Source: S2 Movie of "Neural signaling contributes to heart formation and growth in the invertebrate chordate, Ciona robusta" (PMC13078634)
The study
The authors describe the cells of the Ciona heart and test how signalling pathways, including canonical Wnt and the neuropeptide tachykinin, act in it. The normal heart is a contractile myocardial tube enclosed by a thin pericardium; contractions are peristaltic and can run in either direction.

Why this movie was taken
It is part of a CRISPR-Cas9 test of tachykinin (TK). It shows a live day-10 juvenile from eggs electroporated with plasmids: the PC2 enhancer drives Cas9 in peptidergic neurons, and the U6 promoter drives a pair of guide RNAs against TK in all cells. Plasmid uptake is mosaic, so animals can differ. The matching control movie uses a guide RNA against GFP. The view is a single greyscale panel that appears to be transmitted light, with no fluorescent marker visible and no labels. Whole juvenile in view; 95 frames, 1024 by 1024 pixels. Frame interval and scale are not stated.

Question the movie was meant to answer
What do the structure and movement of the heart look like in a juvenile in which TK was targeted in PC2-positive neurons?

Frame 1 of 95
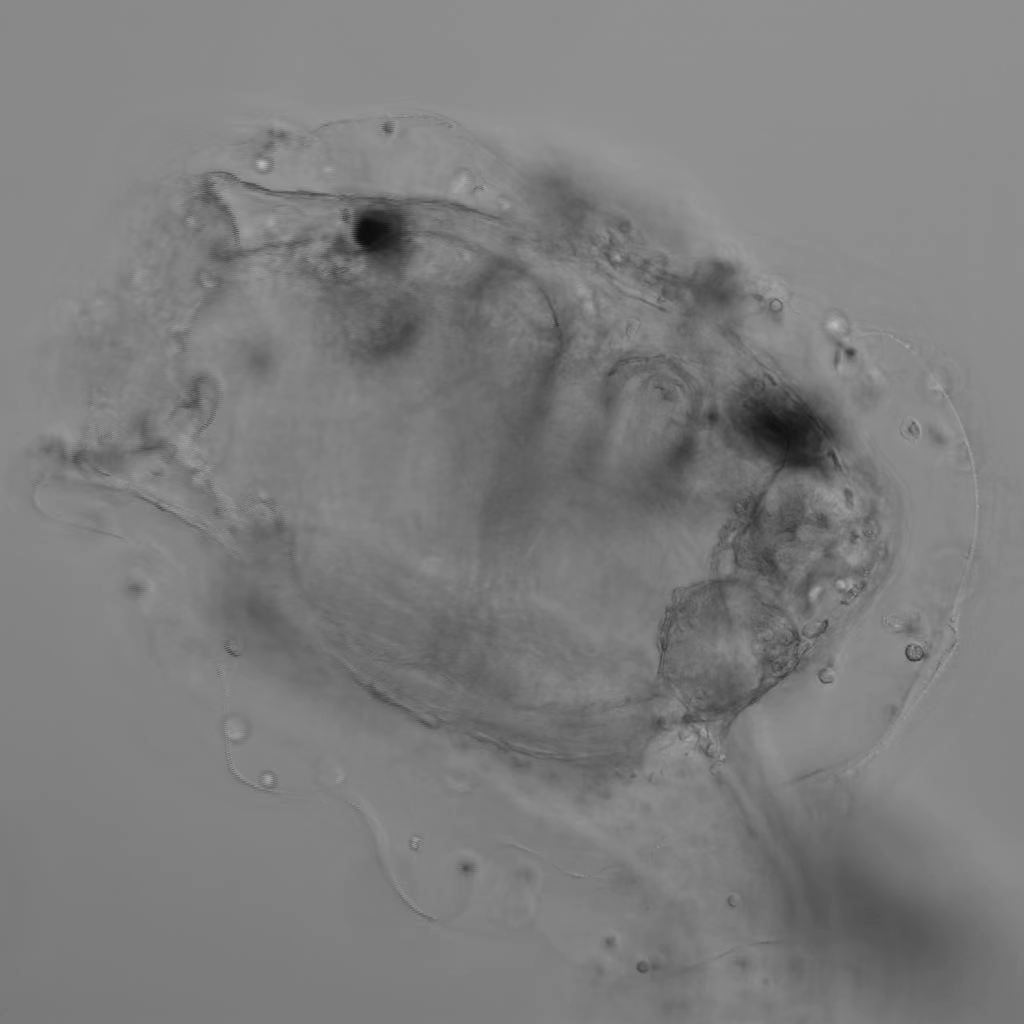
This day-10 juvenile is a small filter feeder: cilia on its gill slits draw water through the pharynx, the endostyle supplies mucus to trap food, and the gut digests it. In normal Ciona a one-layered myocardial tube is joined to a thin pericardium and hangs in its fluid (PMC5023151). Pacemakers at either end drive peristalsis, and in adults PC2-positive neurons ring both ends (PMC7002689), so peptides such as tachykinin could act close by. Editing is mosaic, and this frame cannot show how many neurons lost the peptide.

The body plan is in place. Curved gill-slit borders cross the pharynx wall and the endostyle forms the long ventral band. The dark dorsal spot is probably larval pigment, the dark posterior mass gut contents. The rounded, crinkle-walled sac between endostyle, gut and stalk is in the right place for the heart, and its outer wall is probably pericardium. No tube spans it. Most of it is clear, and against its rear wall sits a crumpled, granular knot about a third of its width, from which fine striations fan along the upper wall. The knot is probably collapsed or bunched myocardium, although a pericardial body, a clump of shed muscle and blood cells, could look similar. Movement will test this.

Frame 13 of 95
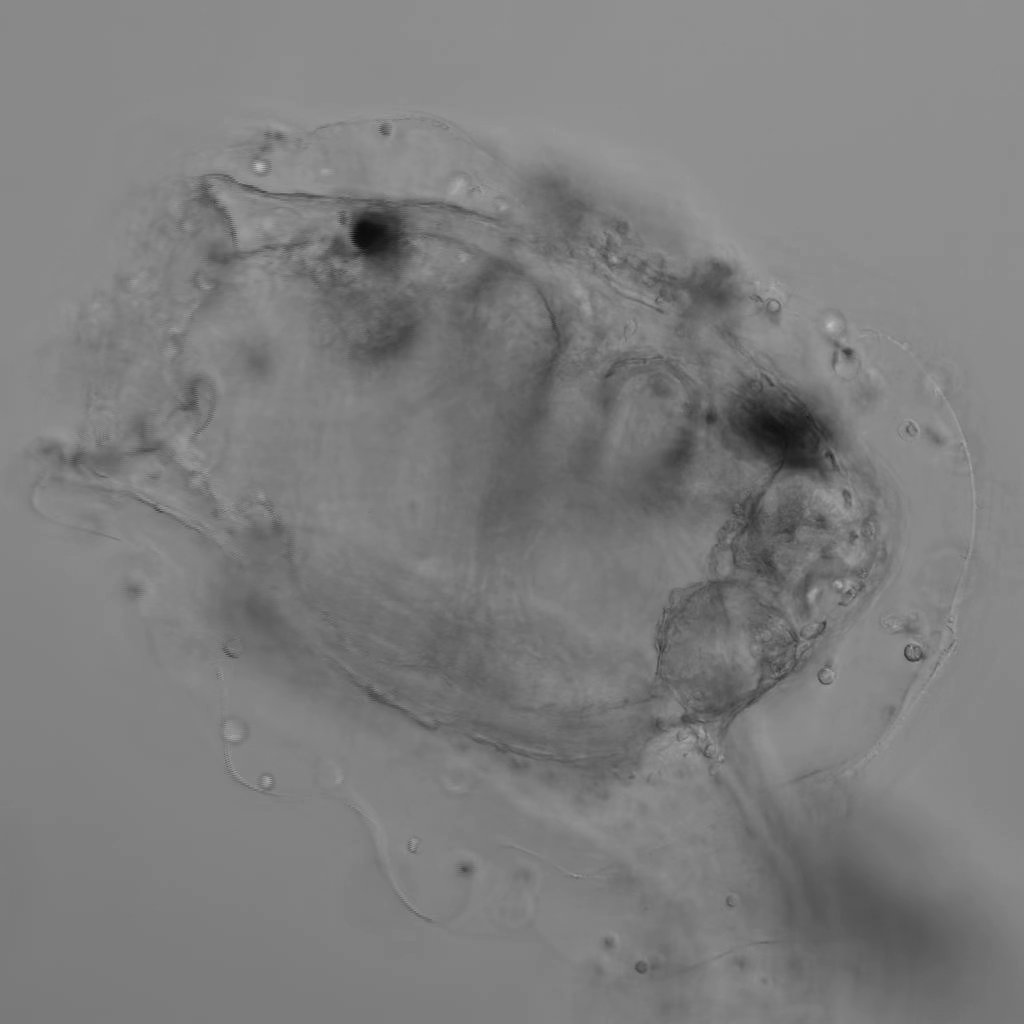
The heart is beating, but only in the crumpled knot at the rear of the sac. The knot draws together and loosens from one frame to the next: it is most compact around frames 2 and 9, when the pale spots along its front edge vanish, and it lies looser between, with a quieter spell at frames 10 to 13. Such fast, local, reversing changes fit contracting myocardium, and they strengthen the reading of the knot as a bunched tube and the outer wall as pericardium. The rest of the sac stays clear and keeps its size and outline, moving only with a slight forward drift of the whole body. The knot therefore twitches in place without sweeping a wave across the pericardial space, so little of the usual pumping stroke is seen. A loose pericardial body jostled by a hidden beating tube is a weaker alternative.

The siphons and pharynx stay relaxed, so a body squeeze is not the cause. In the rear gill slit the contents change outline inside a steady border, probably stirred by cilia. Whether the abnormal form reflects tachykinin loss needs the control.

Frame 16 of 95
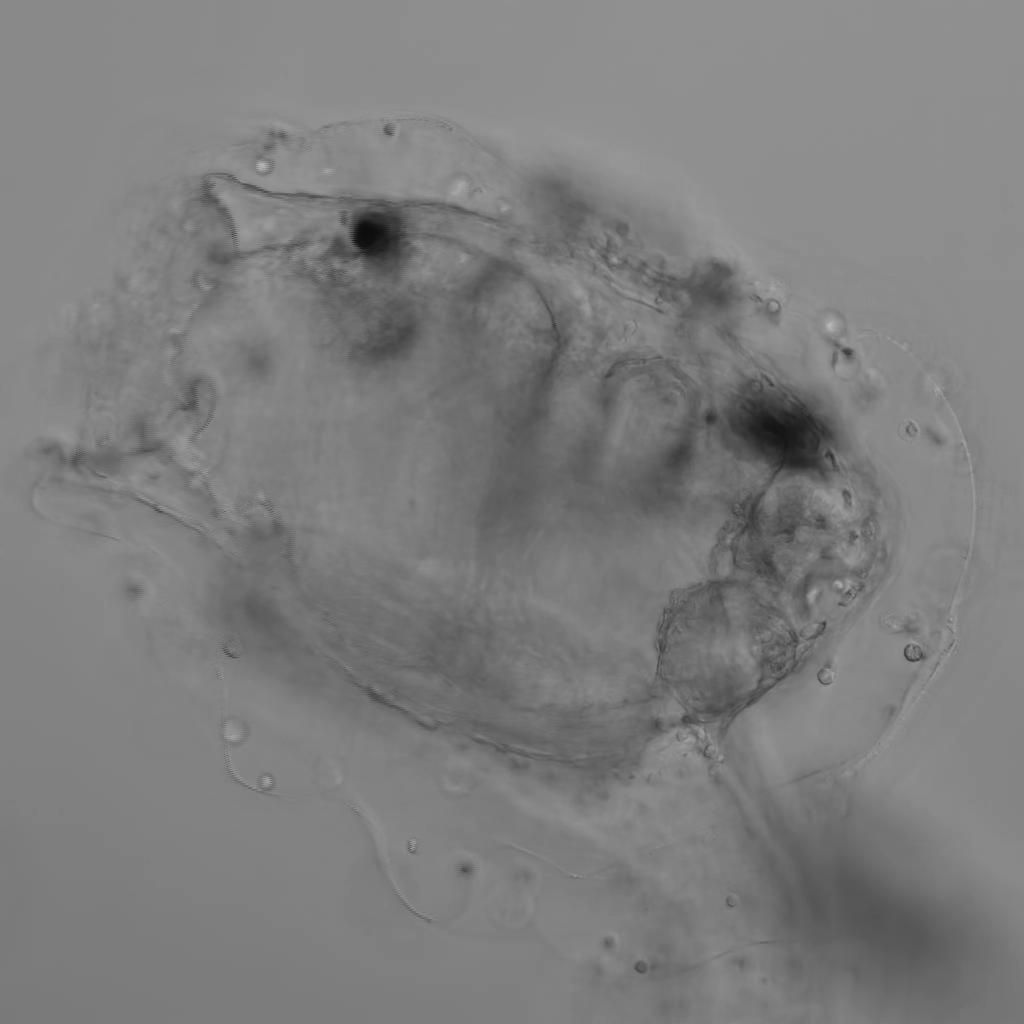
The knot of myocardium completes another twitch: it pulls into a tighter, darker ball at frame 14, losing the pale spots on its front edge, and loosens again at frames 15 and 16. The siphons, pharynx and sac outline hold still, so the force comes from the knot itself. The clear part of the sac shows no constriction or tube wall moving through it. This is contraction and relaxation without a visible travelling wave, as expected if the muscle still works but no longer forms an open tube. These few frames cannot give a rate or a direction of pumping.

In the rear gill slit, the dark material under its upper rim gathers, flattens, gathers and flattens again in successive frames, while the rim holds still. Cilia or a particle they are spinning probably cause this, faster than the frames can follow. Ciliary activity therefore seems to continue, but it says little about whether tachykinin was lost or affects the heart.

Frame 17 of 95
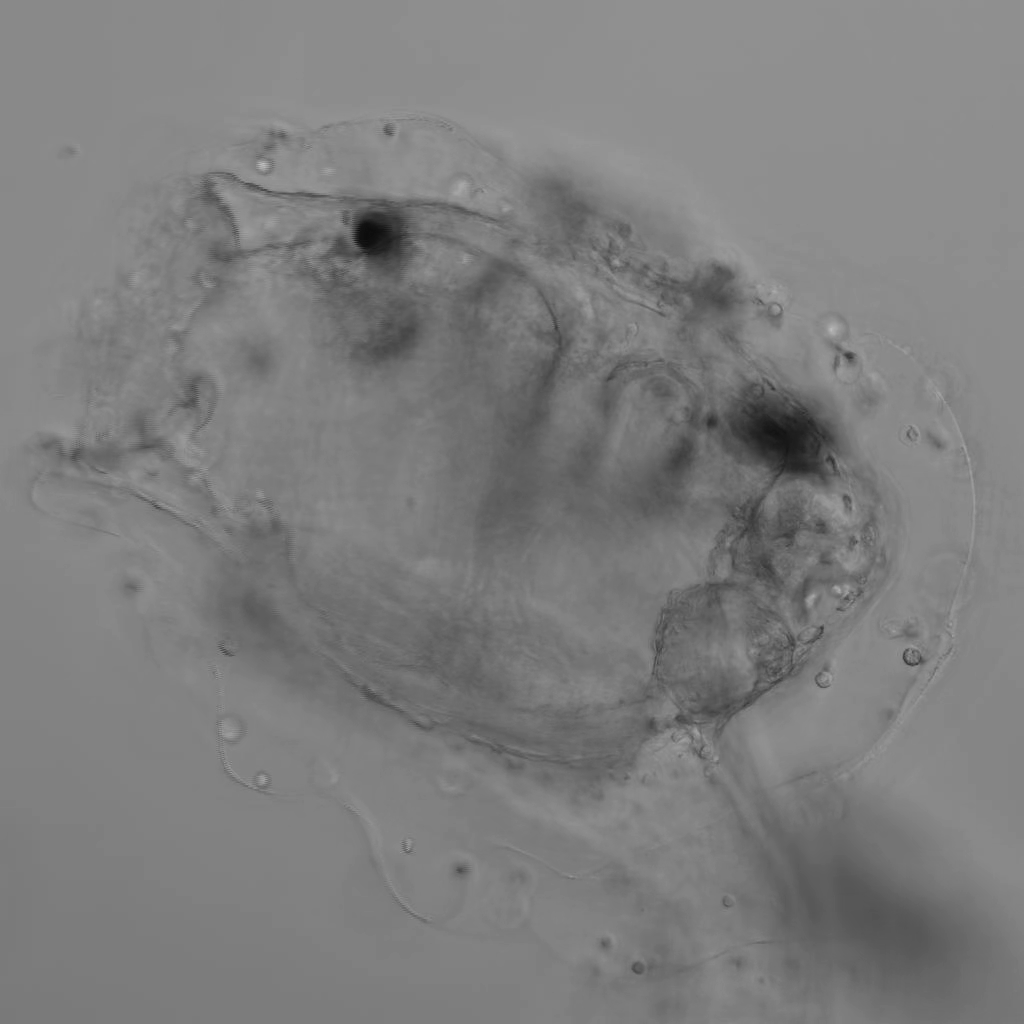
The whole juvenile rocks within one frame, which hides most of what the heart does here. Its front end tips dorsally and its rear end ventrally, while ventral tissues, the stalk and the sac shift forward together. The body turns by well under a degree, and the siphon opening barely narrows. A body-wall muscle twitch or a nudge transmitted through the stalk could cause so abrupt a movement; it is not yet clear which. The sac moves with its surroundings and should not be read as beating. The knot inside it changes only slightly in texture, too little to separate a twitch from the rocking, and no narrowing runs along the sac.

In the rear gill slit, the contents now resolve into a dark, rounded patch with a small ring-like body behind it, inside an unchanged rim. These are probably particles or cells moved by the cilia, though blood cells in a vessel at another depth are possible. Neither change tests the effect of targeting tachykinin.

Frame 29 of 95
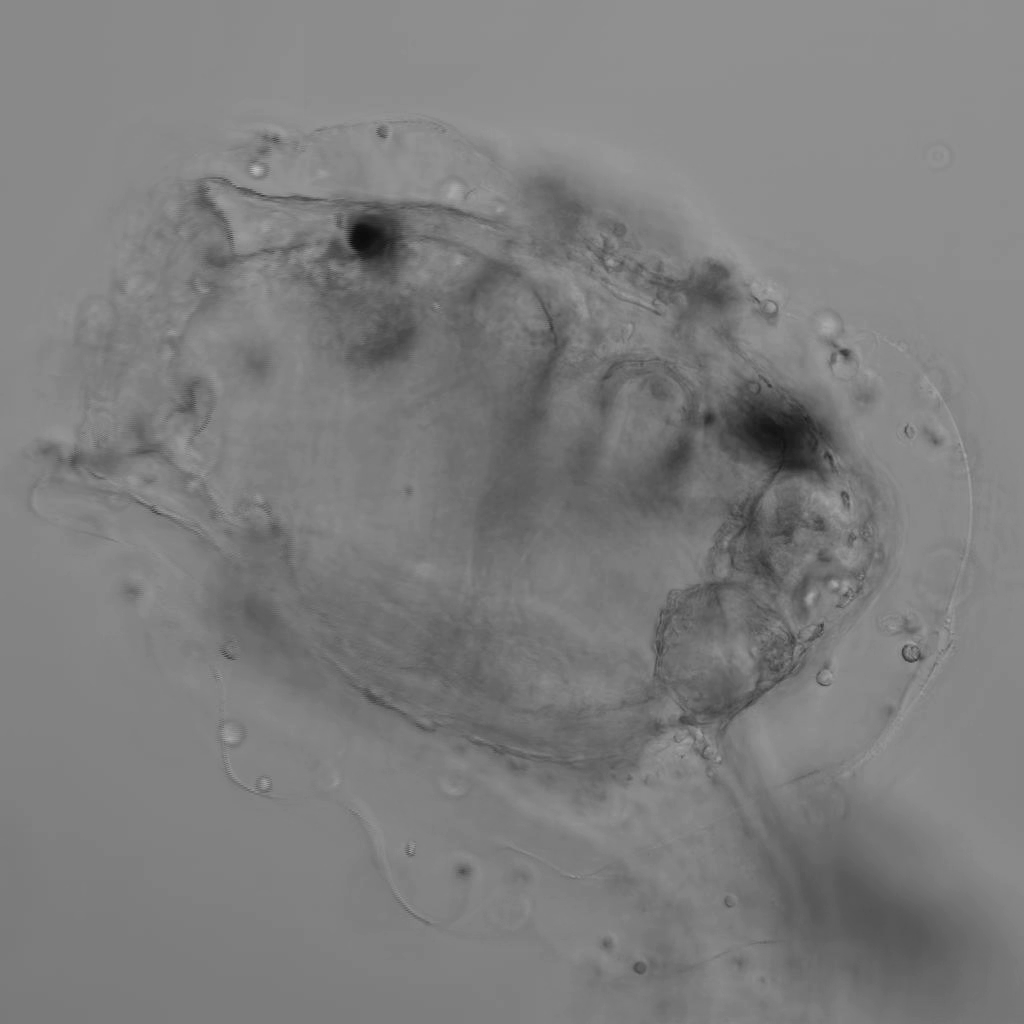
The oral siphon gives a small twitch just as the body rebounds from its rocking, so muscle is probably involved. At frame 19 the lips come slightly closer and the tentacle-like fold inside the rim swings backward; both relax over roughly four to six frames. The body swings most of the way back within two or three frames. A brief contraction of siphon and body-wall muscle would explain both, although an outside nudge could have set it off.

The heart knot keeps twitching through this. It is tight and dark at frames 19, 24 and 29 and looser between, with its pale front spots disappearing and returning each time. The clear remainder of the sac never narrows and no wave crosses it. The myocardium therefore remains excitable, yet its movement stays confined to one side of the pericardial space. The movie alone cannot link this to tachykinin.

Below the dorsal pigment, a small round body comes into view at frame 19 and then stays almost still. It could be a blood cell or a trapped food particle; its near stillness gives no evidence of steady flow there.

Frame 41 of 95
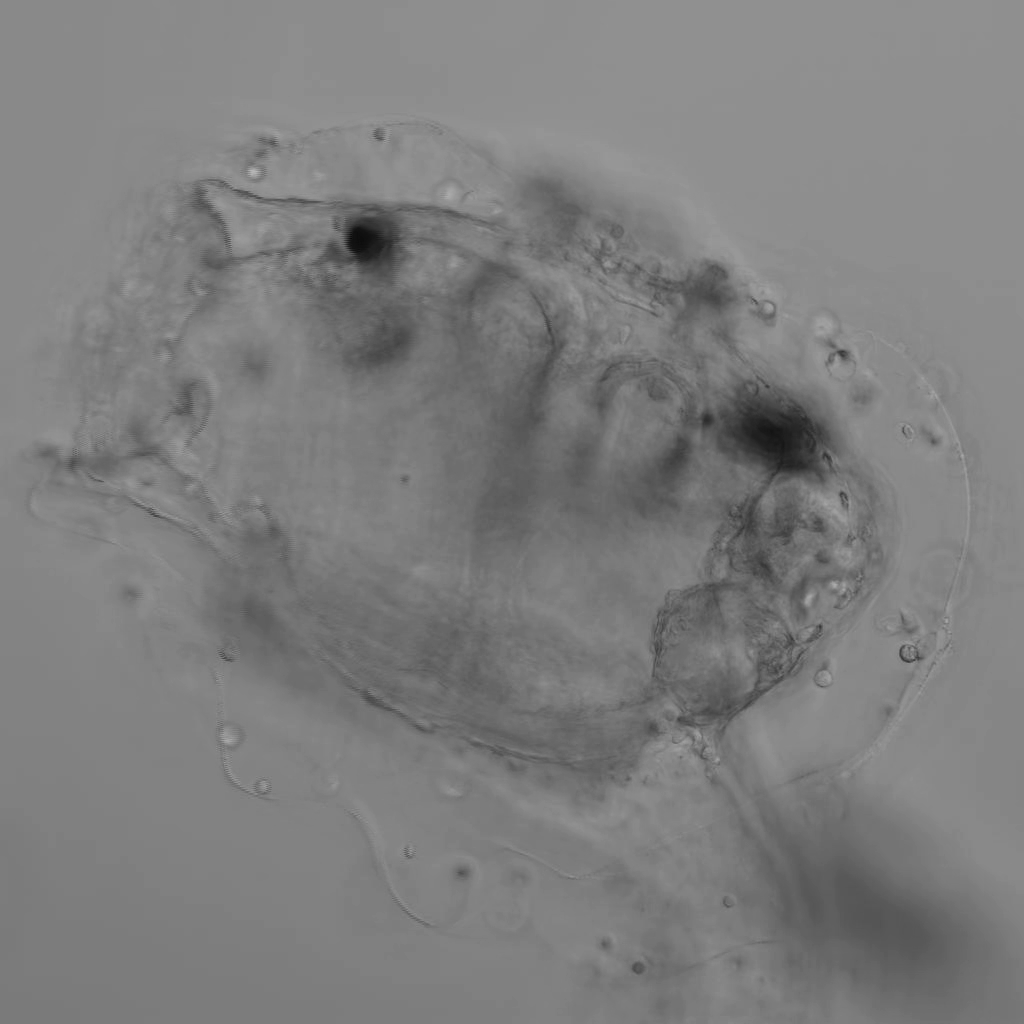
The heart knot goes on contracting at its one spot: it bunches tightly at frames 34 and 39 and loosens between, while the front and middle of the sac stay clear and unmoved apart from slow body drift. The repeated return to the same loose form shows active shortening and relaxation, not a slow change of focus. No constriction leaves the knot, so propagation along a tube is not seen. Rounded cells just outside the lower front corner of the sac, probably blood cells, shift only slowly, so the twitches do not visibly drive them to and fro.

In the middle of the pharynx a small dark body creeps dorsally by about one pixel a frame, as it has, faintly, since the start, while the tissues beside it drift slightly the other way. It is separate from the nearly still body below the dorsal pigment, which has almost faded. In other ascidians cilia carry the endostyle's mucus sheet dorsally across the pharynx wall, so a particle riding that sheet is likely; slow drift in the water could look the same. Dark material in the rear gill slit still comes and goes under an unchanged rim, consistent with ciliary stirring.

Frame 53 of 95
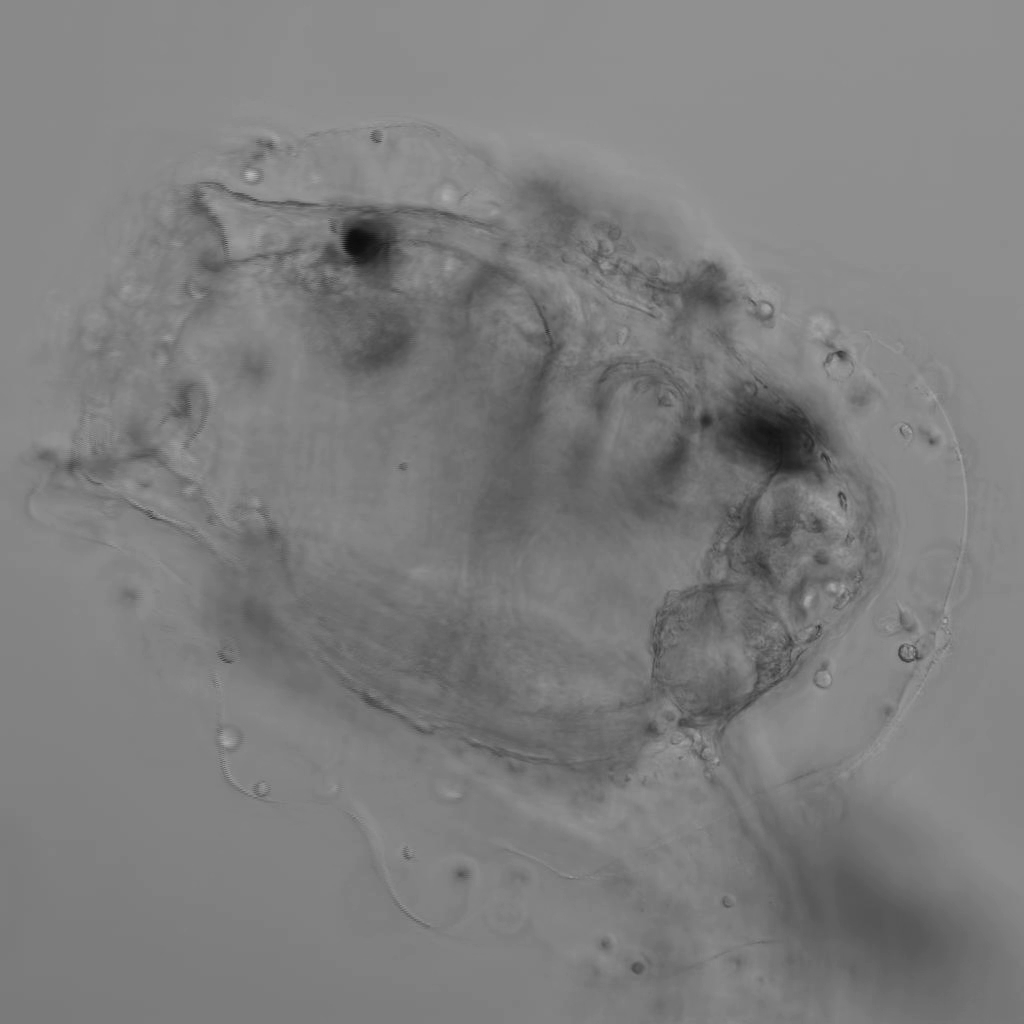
The heart knot pauses briefly and then resumes. It keeps nearly the same loose form from frame 44 to 47, pulls tight again at frame 48 and goes on changing to frame 53. A short rest between bouts of contraction would do this, but samples falling at the same phase of a fast beat would look alike. Throughout, the clear part of the sac holds its outline, moves only with the slight forward drift of the body and carries no wave. Cells outside its lower front corner stay in place and show no surge of blood with the twitches.

The small dark body in the middle of the pharynx continues toward the dorsal side in nearly even steps, while the tissues beside it drift slightly the other way. Its steady pace through both the lull and the twitches suits a cilia-driven mucus sheet better than a blood cell pushed by the heart. Slow drift in the water is still possible, and no sheet is visible.

In the rear gill slit, the contents switch repeatedly between a flat smear and small ring-like bodies, ending as a compact grain under an unchanged rim. Cilia are probably turning loose particles there rather than the slit itself contracting.

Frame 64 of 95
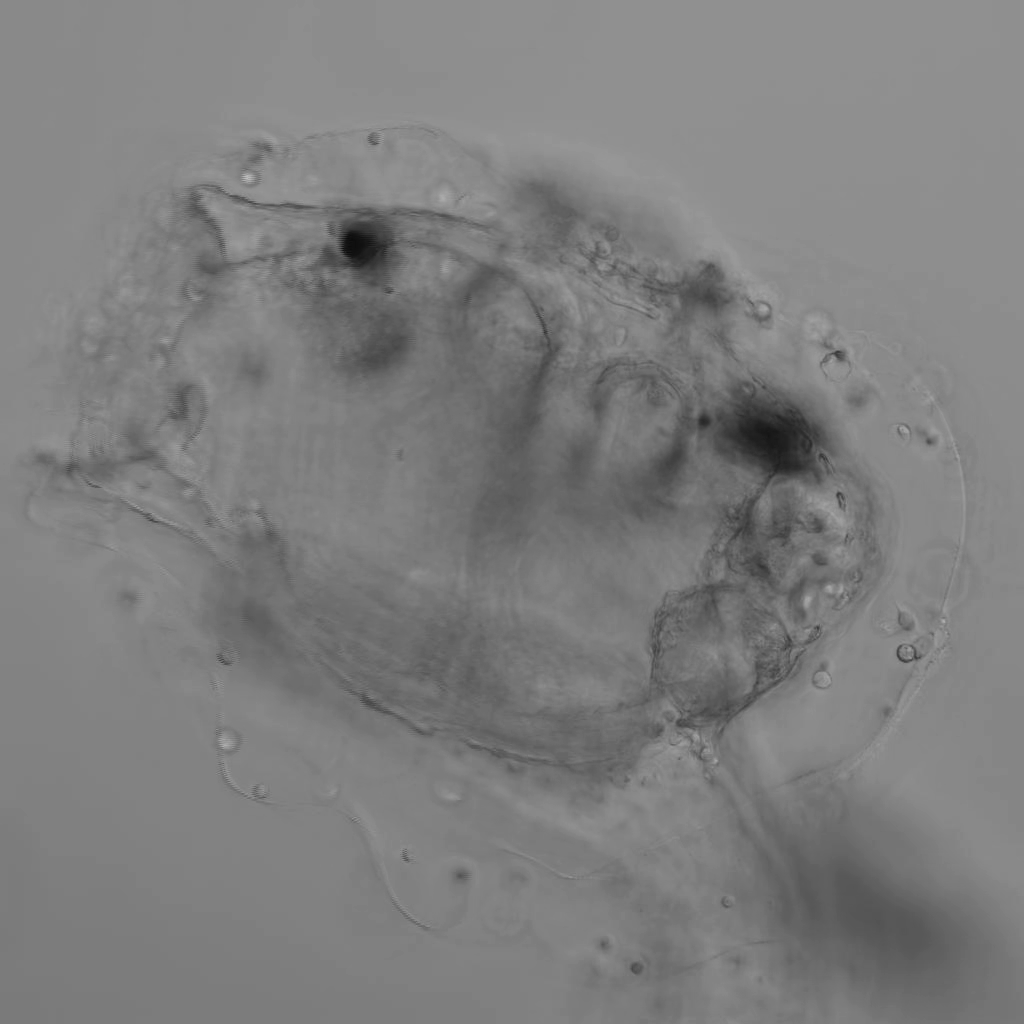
The heart knot twitches repeatedly, and the steadiness of the rest of the sac now carries information. The knot is tight at frames 55, 60 and 63 and looser between, changing about four times as much from frame to frame as the clear front of the sac. A normal tube would sweep its walls across the pericardial space and be caught in different phases there; instead the sac keeps its outline and moves only with slow body drift. The muscle is therefore active but its stroke is confined to the rear wall. Waves running within the knot, or at another depth, cannot be excluded. Without the control this cannot be assigned to targeting tachykinin.

The pharynx is still working. Its small dark body advances dorsally in small, regular steps against the slight tissue drift, and becomes paler and more elongated, probably as the particle turns or leaves focus. This still favours ciliary transport. In the rear gill slit, the small ring-like body gives way to a dark patch under an unchanged rim, as continued stirring would produce.

